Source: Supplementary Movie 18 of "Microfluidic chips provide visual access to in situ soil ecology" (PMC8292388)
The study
The authors make transparent silicone (PDMS) and glass chips with an artificial pore space about 7 µm high, bury them in soil or incubate them with soil in the laboratory, and film the soil organisms, minerals and liquid that enter, to study microbial dispersal and how the pore space changes.

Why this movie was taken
It is the unprocessed recording used for automated particle tracking (frame label "Particle tracking original"); the tracked version is a separate movie. The chip was initially air-filled and had been buried for about two months under deciduous trees in Lund, Sweden (Expt. 1). It was filmed while the chip dried through the adjacent soil layer. Single-panel bright-field view, no stain or fluorescent marker. The large round structures are chip pillars (100 µm diameter); the smaller particles are soil minerals. Described as real time; the paper gives 45 s or 48 s for the sequence and 18.3 frames per second for tracking, but no clock is printed and it is unsure whether this file keeps that speed. Scale bar 100 µm.

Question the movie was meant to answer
Do soil particles between the pillars move during drying and, if so, where and how fast?

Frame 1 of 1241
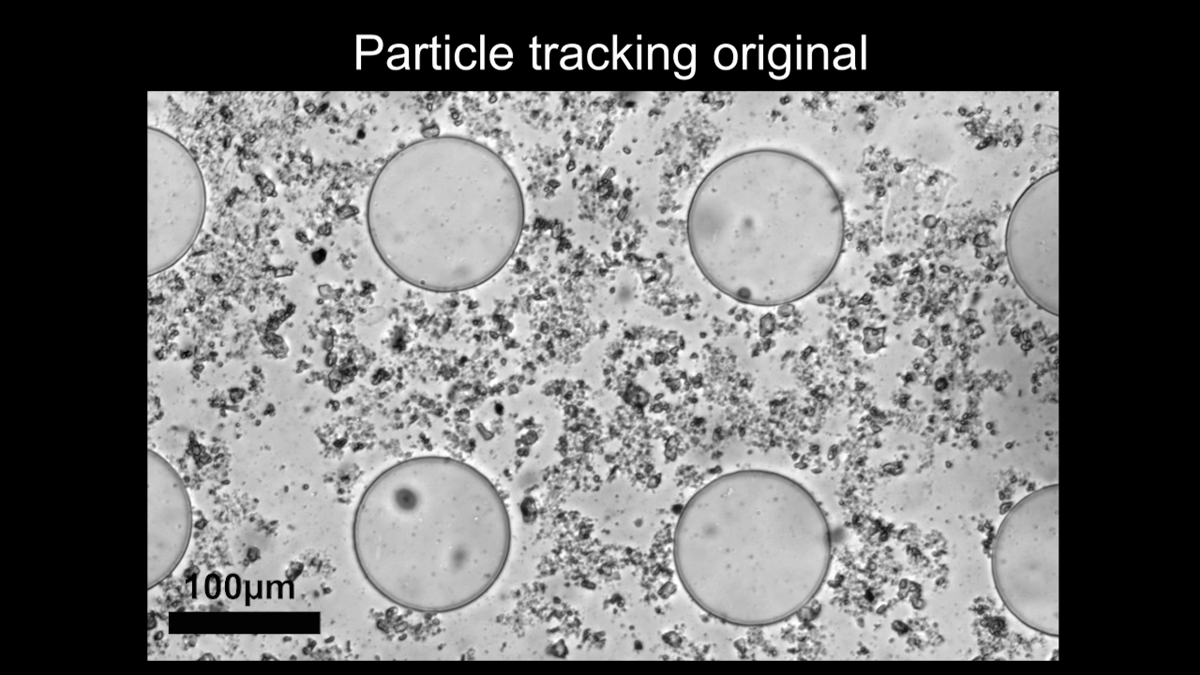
The system is a small artificial soil pore space, a slit about 7 µm high held open by pillars, where water, minerals and any resident microbes share the same narrow passages. The chip began air-filled, so in two months underground the fine mineral grains must have come in from the soil, probably carried mostly by water and perhaps helped by moving organisms. In soils generally, evaporation and capillary suction draw water out of such pores. The flow drags loose grains along, while adhesion, wedging between floor and roof, and microbial slime hold others back. Drying through the adjacent soil should now test which grains are free to move and which paths the water takes.

At this moment the pore space appears still liquid-filled: the pillar outlines are thin and no strongly refracting air–water meniscus crosses the field. Grains, mostly a few micrometres across, lie in loose, porous clusters between the pillars, separated by nearly clear gaps that could act as flow channels. Between the two upper right pillars lies a flat, transparent body about 45 by 60 µm, with smooth thin edges, small clear vacuole-like spaces and scattered granules. It is probably an amoeba flattened in the slit, although one unstained frame cannot prove that it is alive. The small round body beside it could be a cyst or a mineral.

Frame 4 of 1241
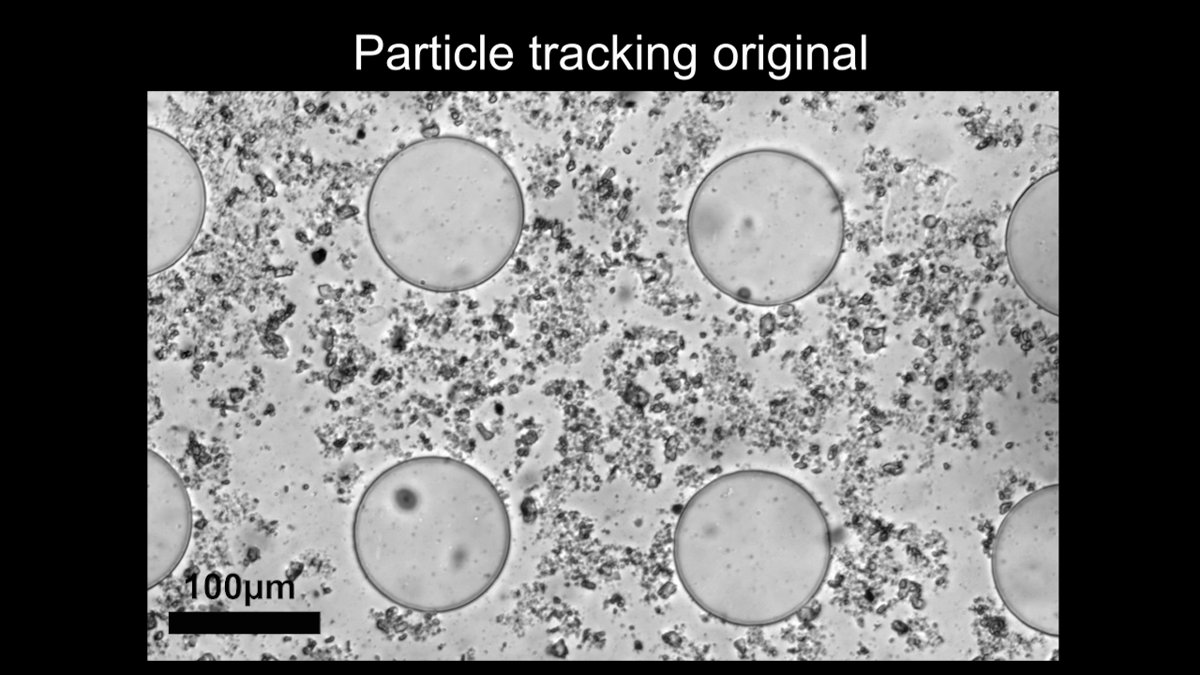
The pore space already divides into a fixed framework and a moving load. The clusters between the pillars keep their places over these three frame steps, while loose particles in the clear passages each shift by 1.5–3 µm. A rod-like speck and an angular grain below the upper right-edge pillar move down and away from it, and a dark grain in the uppermost passage moves from that pillar toward the upper right-central one. If the whole sequence lasts about 50 s, this is only about a tenth of a second.

That is too far for Brownian motion of micrometre-sized grains, which would move them by only a few tenths of a micrometre, and a mineral grain cannot swim. Flowing pore water is therefore the likely carrier, though one short step cannot show that the flow lasts. The clusters' stillness does not show how they are held: they could be stuck to the glass or silicone, bound by microbial slime, wedged, or sheltered by their neighbours. The flattened, probable amoeba shows no change in so short a time. No air–water front has entered.

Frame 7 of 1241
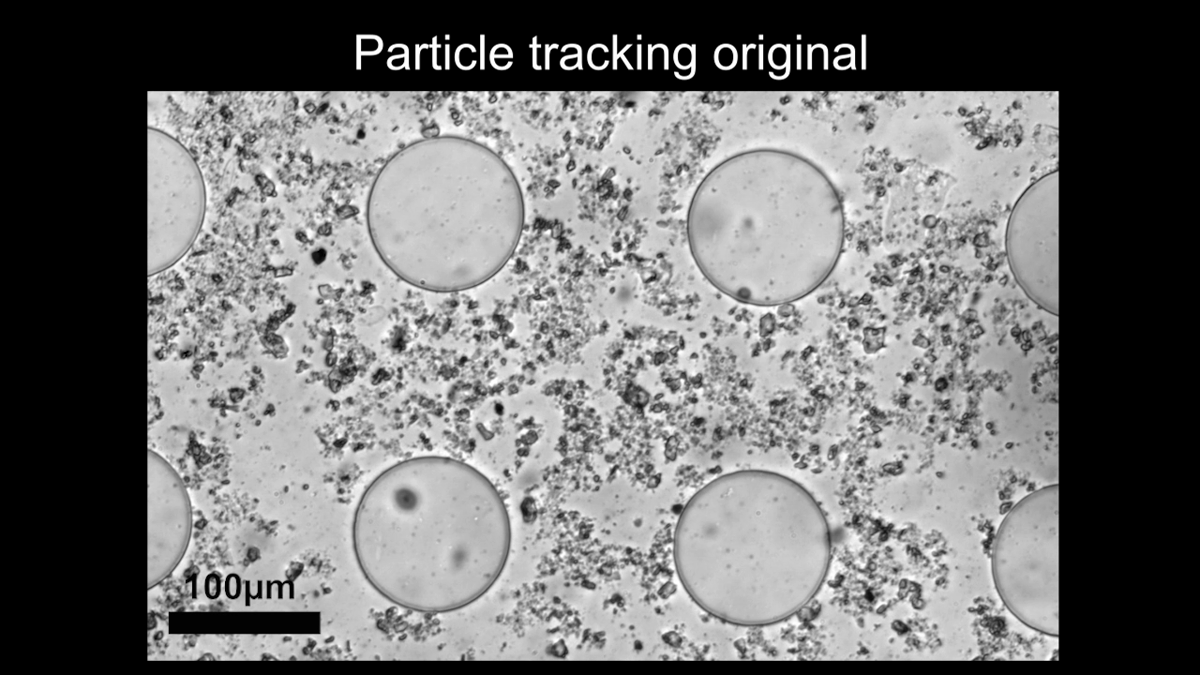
Water flows through the open passages while the grain clusters stay put. Below the upper right-edge pillar the rod-like speck moves about 9 µm and the angular grain beside it about 7 µm, both on the headings of the previous step. In the uppermost passage the dark grain moves about 10 µm toward the upper right-central pillar. Over roughly 0.12–0.16 s that is about 45–90 µm/s, far more than Brownian motion gives.

Mineral grains and a rod travelling together, in lines that follow the gaps, point to advection by pore water and not to separate swimmers, although the rod itself could be a bacterium being carried. Flow favours these gaps because resistance falls steeply as a passage widens, whereas dense clusters obstruct it and their grains may be wedged or glued. Drying elsewhere probably supplies the suction, but nothing in the field shows its source. No air–water front has appeared.

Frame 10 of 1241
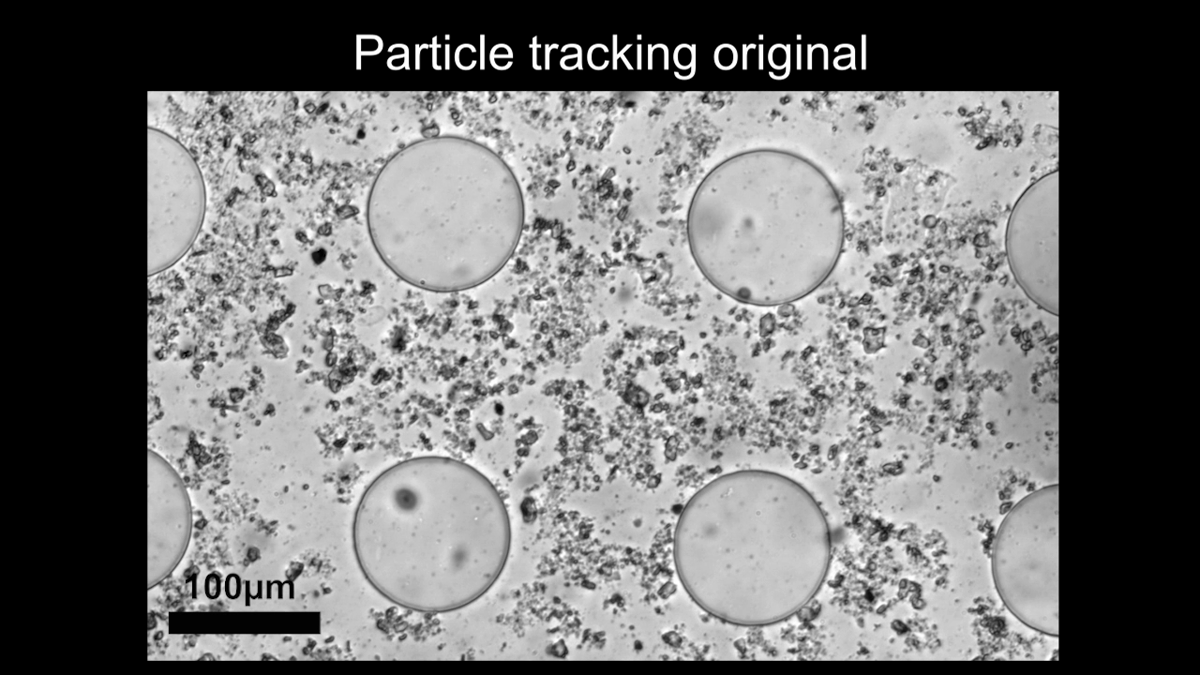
The pore space keeps its two populations: a fixed mineral framework and loose particles travelling in the open water. Below the upper right-edge pillar the rod-like speck moves about 4 µm and the angular grain about 3 µm farther along their paths, while the dark grain in the uppermost passage advances about 7 µm. The clusters, the coarse grains against the pillars and the round body beside the probable amoeba keep their places.

These steps are shorter than the last, but all three particles slow and quicken together, and they are far apart. Uneven frame timing explains that better than a pulse in the flow, so only averages over several steps are useful: roughly 30–65 µm/s so far. The particles differ from one another more steadily, as expected in a shallow slit, where water near the floor and roof moves more slowly than water at mid-height and larger grains rub on the walls. The flow does not visibly shift the clusters, and no air–water front has appeared.

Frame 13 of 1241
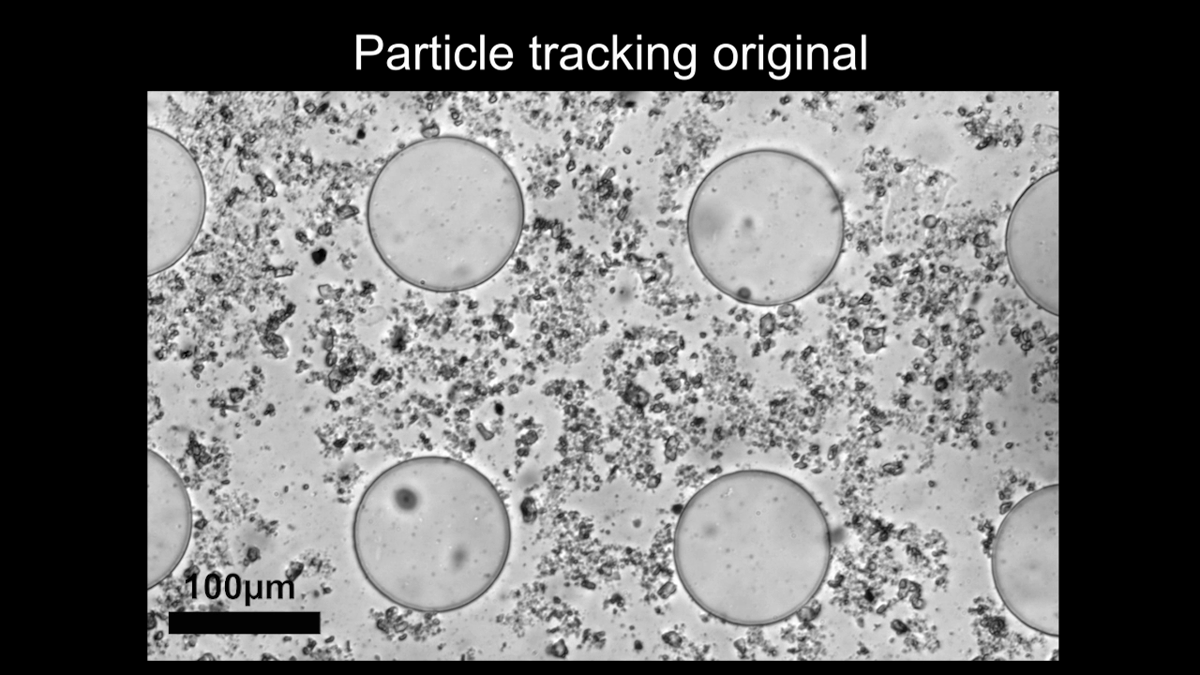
The clusters remain a fixed framework while pore water carries loose particles around them. In this step the rod-like speck below the upper right-edge pillar travels about 8 µm, turning slightly on the way, and the angular grain near it about 5 µm. The dark grain in the uppermost passage moves another 10 µm. Since the start they have covered roughly 23, 17 and 33 µm, or about 50, 35 and 70 µm/s, on steady headings.

Specks also drift in one shared direction in each of several other passages, notably down the left flank of the upper right-central pillar and past the right flank of the lower left-central pillar. Flow along connected gaps explains this; independently swimming microbes would scatter. The turning rod fits rotation in the shear near a wall. Grains a few tens of micrometres from these paths stay exactly in place, so they are probably stuck, wedged or sheltered. No air–water front has entered.

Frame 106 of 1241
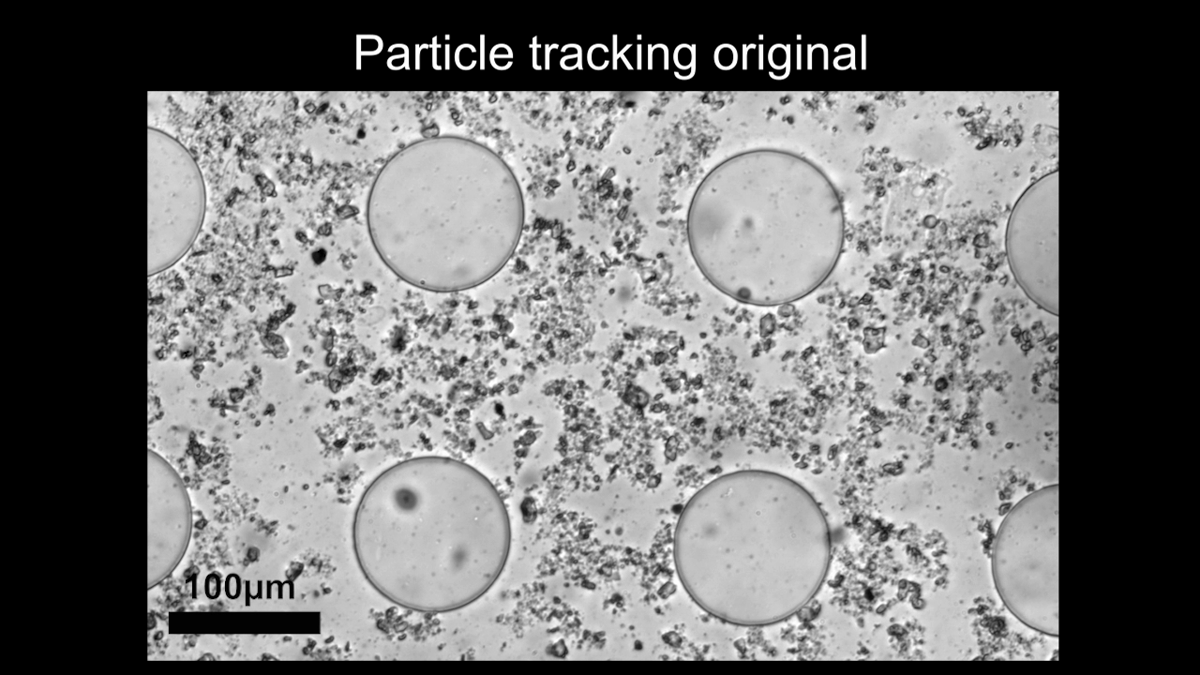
Pore water streams steadily through the open passages while the mineral framework is held firmly. Over roughly 4 s, about 97 % of the grain patches stay within a micrometre, but specks pass continuously along fixed routes. They run down the channel between the two lower right pillars, along the uppermost passage toward the upper right-central pillar and down its left flank, and past the right flank of the lower left-central pillar. Typical specks move at 25–60 µm/s, and faster ones exceed 100 µm/s in the lower right channel.

Loose coarse grains use the same routes. The angular grain is carried about 100 µm into the lower right channel, and the dark grain in the uppermost passage travels well over 100 µm and is now passing just above the upper right-central pillar. So grain size alone does not hold the framework: adhesion, wedging under the low roof or slime must add to it.

The probable amoeba moves independently of these streams. Its clear vacuole shifts about 3–4 µm down the cell, near 1 µm/s, and granules inside stream the same way several times faster. No air–water front has arrived.

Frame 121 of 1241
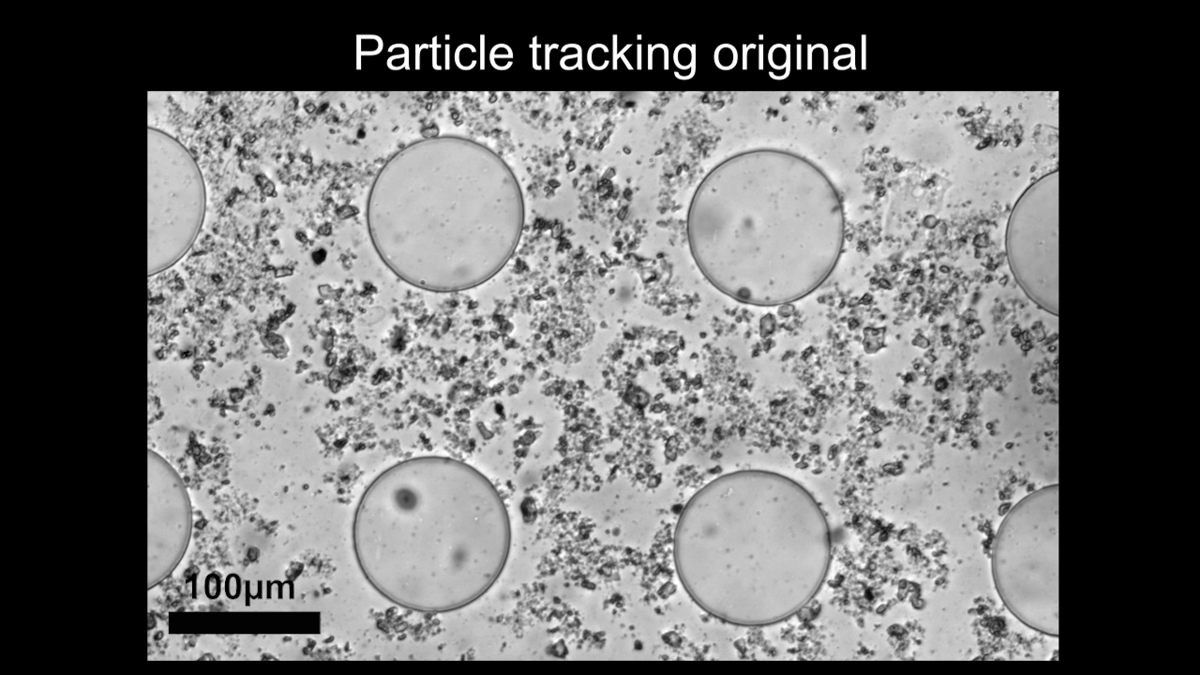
The pore space is not quiet: specks keep drifting along the same passages while the framework stays locked. In this interval of about 0.6 s the loose dark grain in the uppermost passage shows how transport stops. It moves about 11 µm farther, then meets a small clump fixed just above the upper right-central pillar and comes to rest against it. Finer specks keep passing on both sides at about 20 µm/s, so the grain is held by the obstacle and not by still water.

This is filtering by interception: a coarse grain nearly as tall as the slit cannot slip over or around an obstacle that small specks pass freely. Whether it sticks or is merely pressed on by the current cannot yet be told. In soils generally, such catches can start new clusters or narrow a pore. In the lower right channel and beside the lower left-central pillar, specks run at about 30 µm/s and faster. No air–water front enters, so capillary forces from a meniscus are not yet acting here.

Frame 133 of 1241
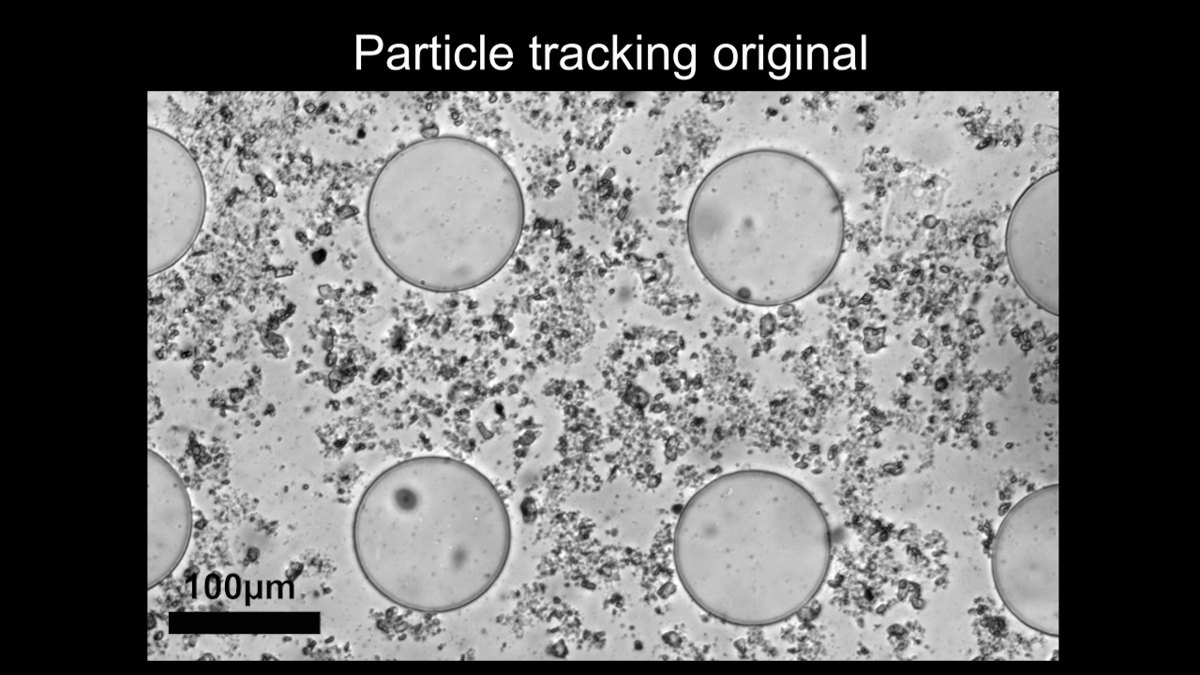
Flow through the open passages continues unchanged over about 0.5 s, and the mineral framework holds. In the channel between the two lower right pillars a dark speck runs the narrow throat at about 200 µm/s, then slows to roughly half that or less where the channel opens below it. Water must speed up through a constriction to carry the same volume, so the slowing marks the throat as the tight point of this route.

Above the upper right-central pillar, the caught coarse grain begins to roll over the small clump that stopped it, so the current is still pushing it and its hold is weak. The patches of very fine grains left of that pillar and below it keep their places beside moving water. Fine grains have a large surface for their weight and probably stick well to each other and to the walls, with or without microbial slime. They also lie where drag is least, close to the walls and to one another. No air–water front is visible.

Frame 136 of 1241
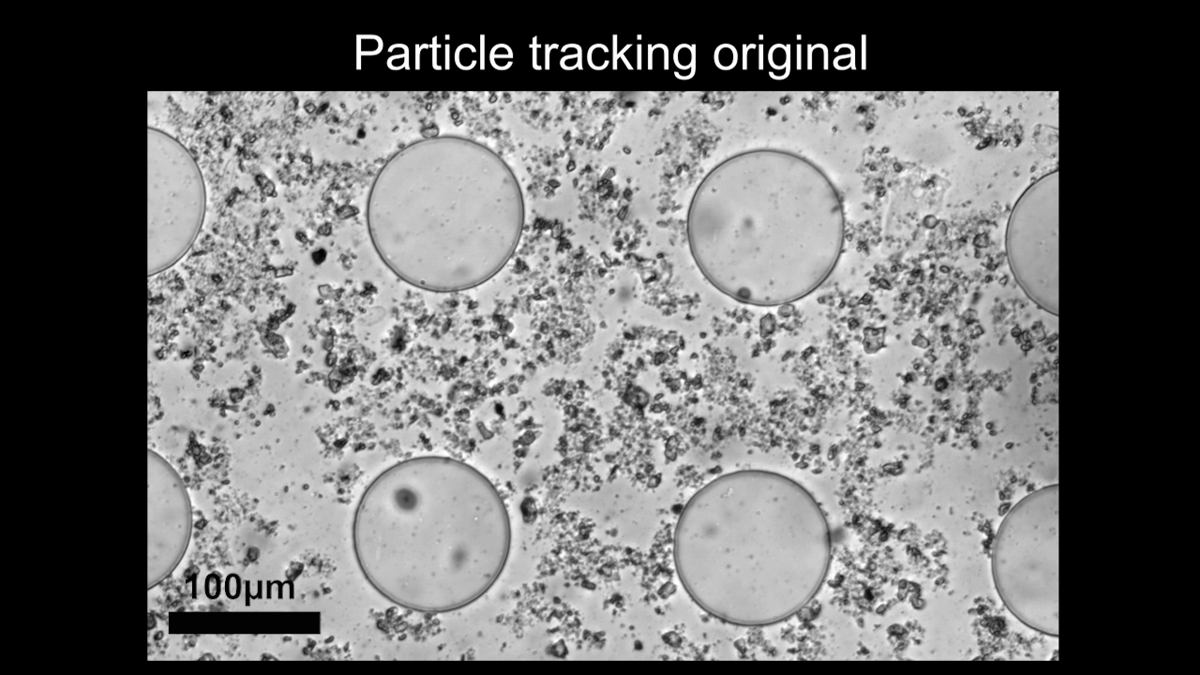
Pore water flows through the wide clear passage in the lower right, between the pillar-side clusters, while the mineral framework stays locked. Several loose specks there, including a slender one, move in a shared direction from the open area into the gap between the two lower right pillars. The slender one shifts about 13 µm, near 100 µm/s, and another covers about 25 µm through the narrowest part, near 200 µm/s. They follow the path and speeds of specks that passed a few tenths of a second before.

The common heading and repeated path favour drift over independently swimming microbes, though a slender speck could still be a bacterium being carried. Water takes this route because it meets little grain resistance, and drying nearby probably supplies the suction. Grains lining the passage and clinging to the pillars do not move, so they probably adhere or are wedged strongly enough to resist this drag. No air–water front is visible, so suction could be acting from outside the field.

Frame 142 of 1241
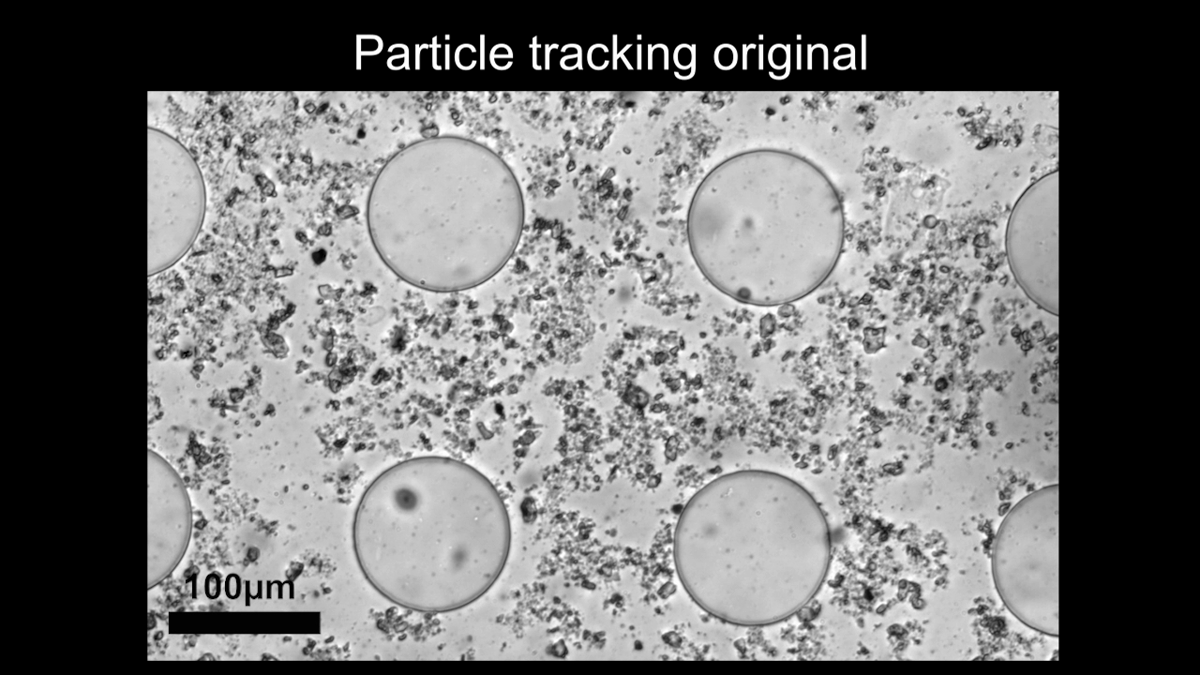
Specks continue to be carried through the open passages over about 0.25 s, and the solid framework again shows no resolvable change. In the lower right channel, the dark speck that has just cleared the throat slows from over 150 µm/s to about 60 µm/s as it enters the wider space below, and the slender one follows it. In the uppermost passage and down the left flank of the upper right-central pillar, specks drift at about 20–30 µm/s. The coarse grain caught above that pillar has rolled onto the clump but not yet come free.

Between the two upper right pillars, the probable amoeba keeps its outline and the rounded body beside it neither rolls nor shifts. A cell crawling near 1 µm/s would move only a fraction of a micrometre in this time, so its stillness says nothing about activity. It spreads over the glass or silicone out of the main streams, which probably spares it the strongest drag. No air–water front enters to pull on cells or grains by capillary force.

